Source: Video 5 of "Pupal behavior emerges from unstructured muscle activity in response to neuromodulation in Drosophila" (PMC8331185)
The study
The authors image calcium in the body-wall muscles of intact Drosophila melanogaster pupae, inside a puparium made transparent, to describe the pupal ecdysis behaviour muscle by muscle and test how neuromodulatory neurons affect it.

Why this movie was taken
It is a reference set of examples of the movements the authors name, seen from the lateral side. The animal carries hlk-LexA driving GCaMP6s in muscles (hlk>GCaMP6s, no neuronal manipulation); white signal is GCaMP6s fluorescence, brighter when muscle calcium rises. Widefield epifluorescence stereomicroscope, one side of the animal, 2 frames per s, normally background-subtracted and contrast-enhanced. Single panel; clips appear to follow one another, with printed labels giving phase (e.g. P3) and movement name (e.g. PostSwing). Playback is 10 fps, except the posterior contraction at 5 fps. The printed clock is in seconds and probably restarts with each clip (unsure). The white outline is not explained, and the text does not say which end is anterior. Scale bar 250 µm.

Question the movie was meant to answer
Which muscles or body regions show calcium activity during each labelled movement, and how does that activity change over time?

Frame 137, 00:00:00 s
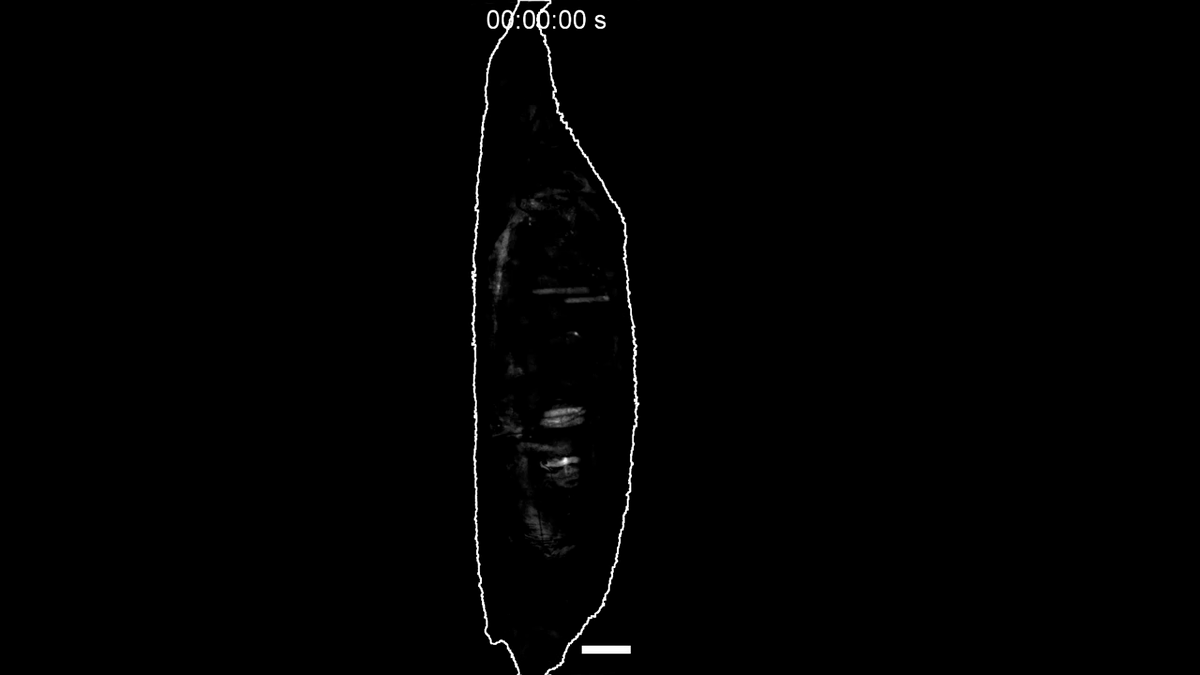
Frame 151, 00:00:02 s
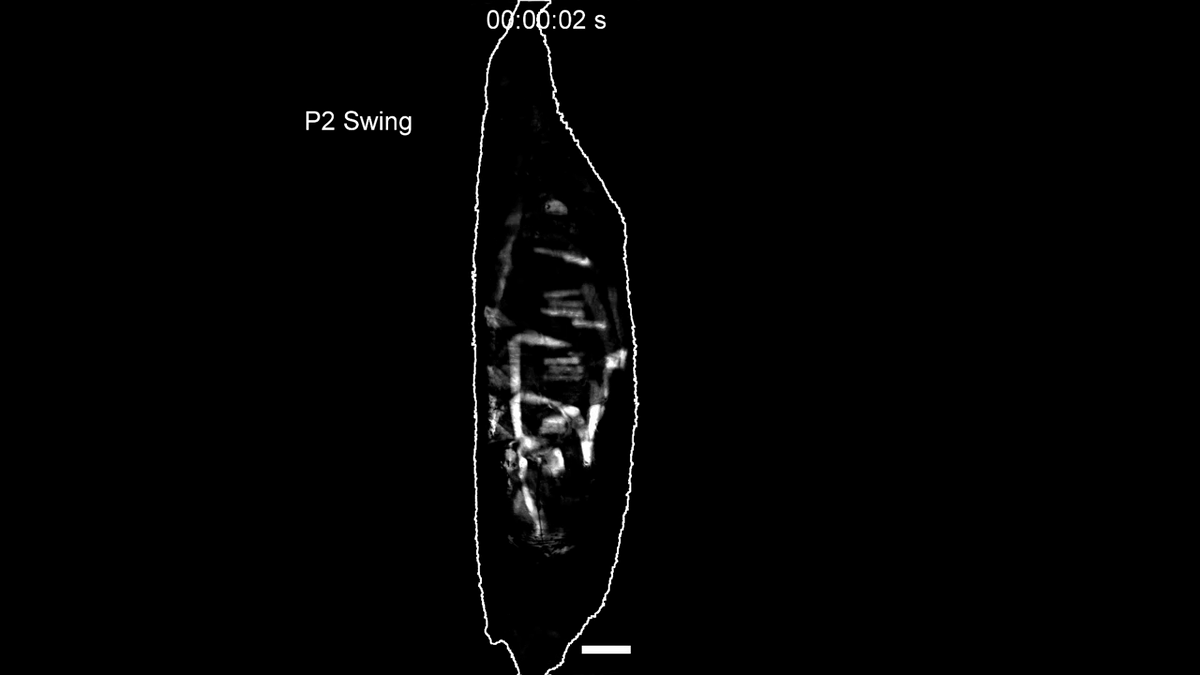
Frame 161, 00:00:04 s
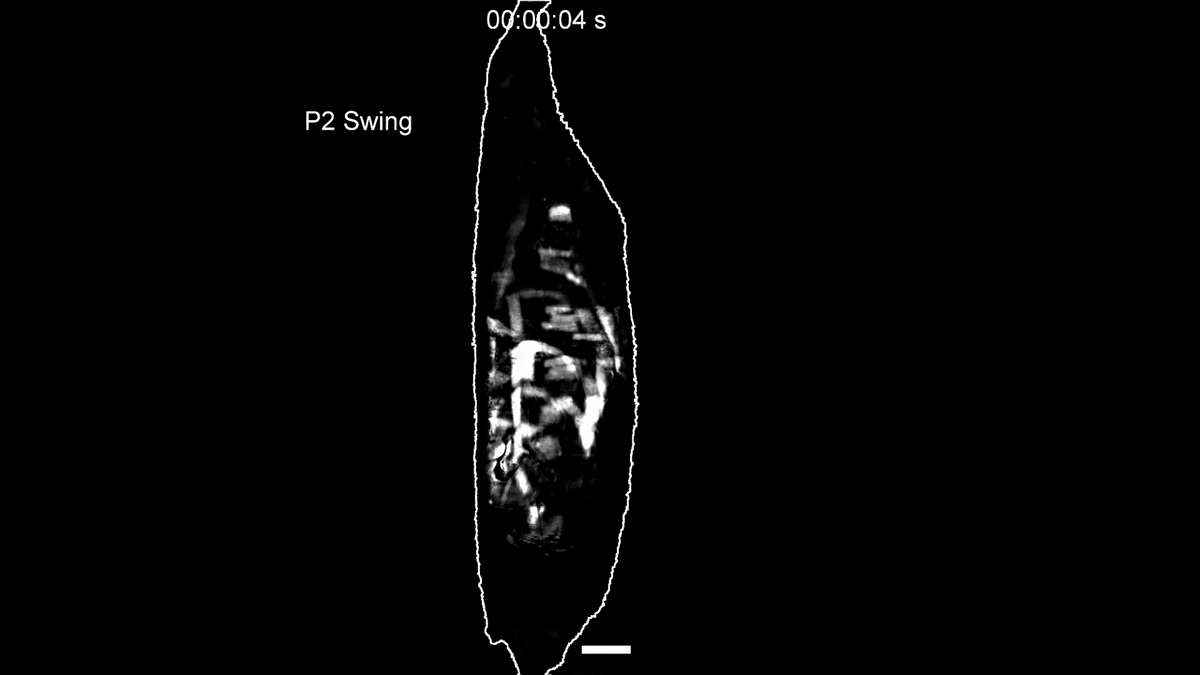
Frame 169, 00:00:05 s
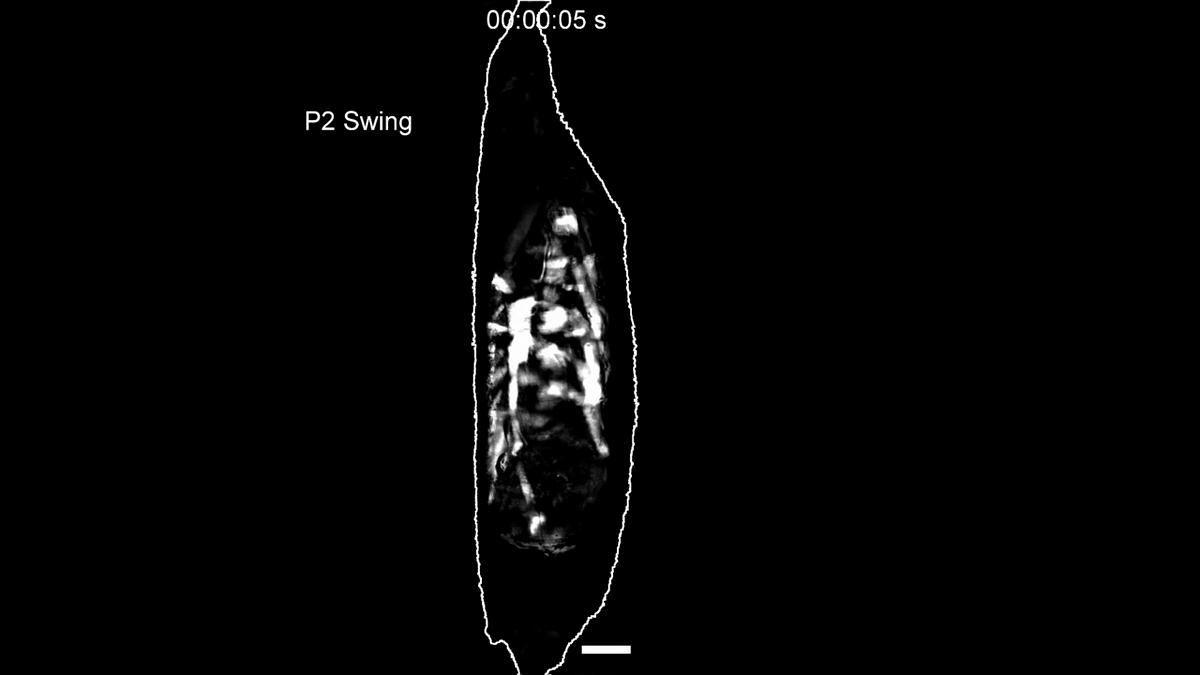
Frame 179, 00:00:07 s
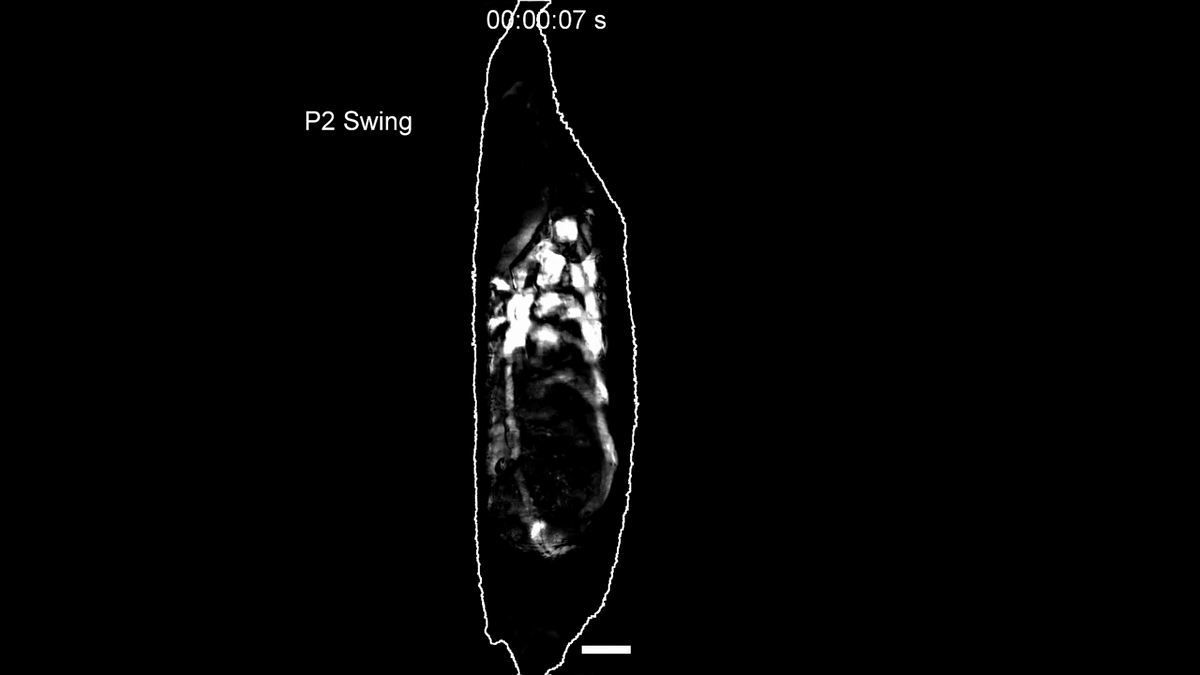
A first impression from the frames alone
The transverse front outruns the longitudinal front, so their lag grows along the body. By about 2 s, faint to moderate signal is already present in transverse groups from near the posterior end to the compact group nearest the head. The longitudinal front is then only near mid-body, and it reaches the anterior segments at about 5-7 s. Near the starting end the two muscle types light almost together, but anteriorly the gap is several seconds. A single motor wave with a fixed transverse-to-longitudinal delay would keep the lag constant. Two waves with different speeds, or a fast low-level priming of transverse motor neurons followed by a slower power wave, would fit better. In larval crawling transverse muscles usually follow longitudinals, so this would be a different circuit regime.

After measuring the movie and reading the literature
Side muscles light early, before the swing wave
In three swings of what appears to be one fly pupa, the ring-wise side muscles lit weakly along most of the flank within about two seconds, while the lower (ventral) lengthwise muscles lit one segment after another, so the gap between them was largest near the head.

What failed comes first. The growing lag does not hold against dorsal longitudinal muscles (0 of 3 swings), and a distinct early plateau was found in only 3 of 9 transverse traces. A second animal, the opposite flank and motor neuron activity could not be tested.

What holds is narrower. A Swing compresses one flank of the pupa from tail to head. In 3 of 3 swings of apparently one animal, ventral lengthwise muscles lit segment by segment, while transverse muscles lit almost together, so the lag grew from A6 to A2 by 0.75-0.85 s per segment at 20% of each muscle's displayed peak. Within A6-A3 the growth is clear in 2 of 3; in bout 2 it rests on A2. The Video 5 clip begins with posterior bars already lit; two later swings in Video 6 have quiet baselines and repeat the pattern. The first Video 6 swing is the same recording and was not counted.

In one P1 rolling contraction the same transverse muscles lit stepwise, 2.0 to 7.5 s from A5 to A2. They also led dorsal muscles there, so what separates the Swing is near-synchronous onset, not the lead itself.

The first reader proposed two wave speeds or priming followed by a power wave. Two speeds fit poorly: early transverse onset is nearly flat, and in 1 of 3 swings A3-A4 preceded A6. At 50% of peak the ventral lag growth is gone in 2 of 3 swings and small in the third, so strong transverse activity moves roughly with the wave. Weak early recruitment followed by wave-locked activity fits best, but one graded drive with a lower transverse threshold remains a serious rival, since 6 of 9 traces ramp without a stall. Cause is untested. The early part may be the Brace, which uses the same muscles.

The source paper says all compartments activate together in each hemisegment, yet shows part of this: transverse bars in A2-A6 together at 00:00 of Fig 8C, a 1.5-2 s transverse lead in A4 in Fig 4C, and a lead in A4 but not A6 in Fig 7E, N = 10. The schematic in Fig 7-supplement 1 draws them stepping. Larval work reports segment-synchronous transverse contraction between crawling waves and longitudinal-before-transverse order within segments. What remains new is modest: the segment-by-segment timing, its dependence on threshold, and the contrast with one RollCon.

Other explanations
1. Two travelling waves of different speed (first reader), 10%: transverse onset is nearly flat, and in 1 of 3 swings (bout 3) A3/A4 precede A6.
2. One graded drive: transverse muscles have a lower threshold and a slow rising skirt, longer toward the head, 30%. For: 6 of 9 traces ramp without a stall, and ventral lag growth mostly vanishes at 50%. Against: stall in 3 of 9; stepwise onset in the RollCon.
3. The early part is the Brace (same M21-23) running into the next Swing; about 30%, overlaps with the best explanation. For: anterior-first order in bout 3; Brace-like bars after bout 3. Against: Fig 7E, from P2 before the Brace by the text, has transverse muscles leading in A4. Opposite flank not visible.
4. Late ventral muscles, not early transverse muscles, make the lag grow: 25%, overlaps. For: no growth against dorsal muscles, 0 of 3. Against: transverse onset itself is flat while the wave is not.
5. Residue, scatter or contrast stretch, <5%: quiet baseline before bouts 2 and 3, resolved bars.

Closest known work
PMC8331185 (source, opened in passages and figures): nearest; Figs 4C, 7E and 8C already show the transverse lead. Left as new: timing segment by segment to A2, the contrast with RollCon, and the dependence on threshold.
PMC10409504 (opened in passages): nearest other paper. Larval crawling: lateral transverse muscles contract together in A2-A7 between waves, longitudinals in sequence; A31c/A26f neurons involved. Same: near-synchronous transverse versus sequential longitudinal recruitment. Differs: larva, contraction confined to the interwave phase, no wave-locked strong phase.
PMC4980426 (opened in passages) and PMC6994239 (opened in passages): in larval segments longitudinals lead and transverse follow; the pupal Swing order is the reverse.
PMC8716061, PMC5720592 (openings of abstracts only): ecdysis peptide and motor timing; not read further.

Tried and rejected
Rejected: a second, faster travelling front; and the general claim for all flank longitudinals (dorsal 0 of 3). My earlier statement that a plateau is the rule was cut back: 3 of 9 traces by the stall test. Kymographs of oriented ridges were too cluttered. Low cuts (base+15, base+25, 10%) were unstable under ROI shifts, so the base+25 values from checks are descriptive only. Bout 3 D A5 ROI failed and was left out. RollCon A6 was saturated at the start; RollCon transverse muscles also led dorsal ones by 2.5, 2.5 and 1.0 s in A5-A3, so a transverse lead as such is not special to the Swing; the near-synchronous onset is. Video 6 swing 1 was excluded as a duplicate. Fig 4A compass and schematics disagree on the dorsal side; I took the left column as ventral from muscle layout (M12/13), and the ventral/dorsal wording depends on that.

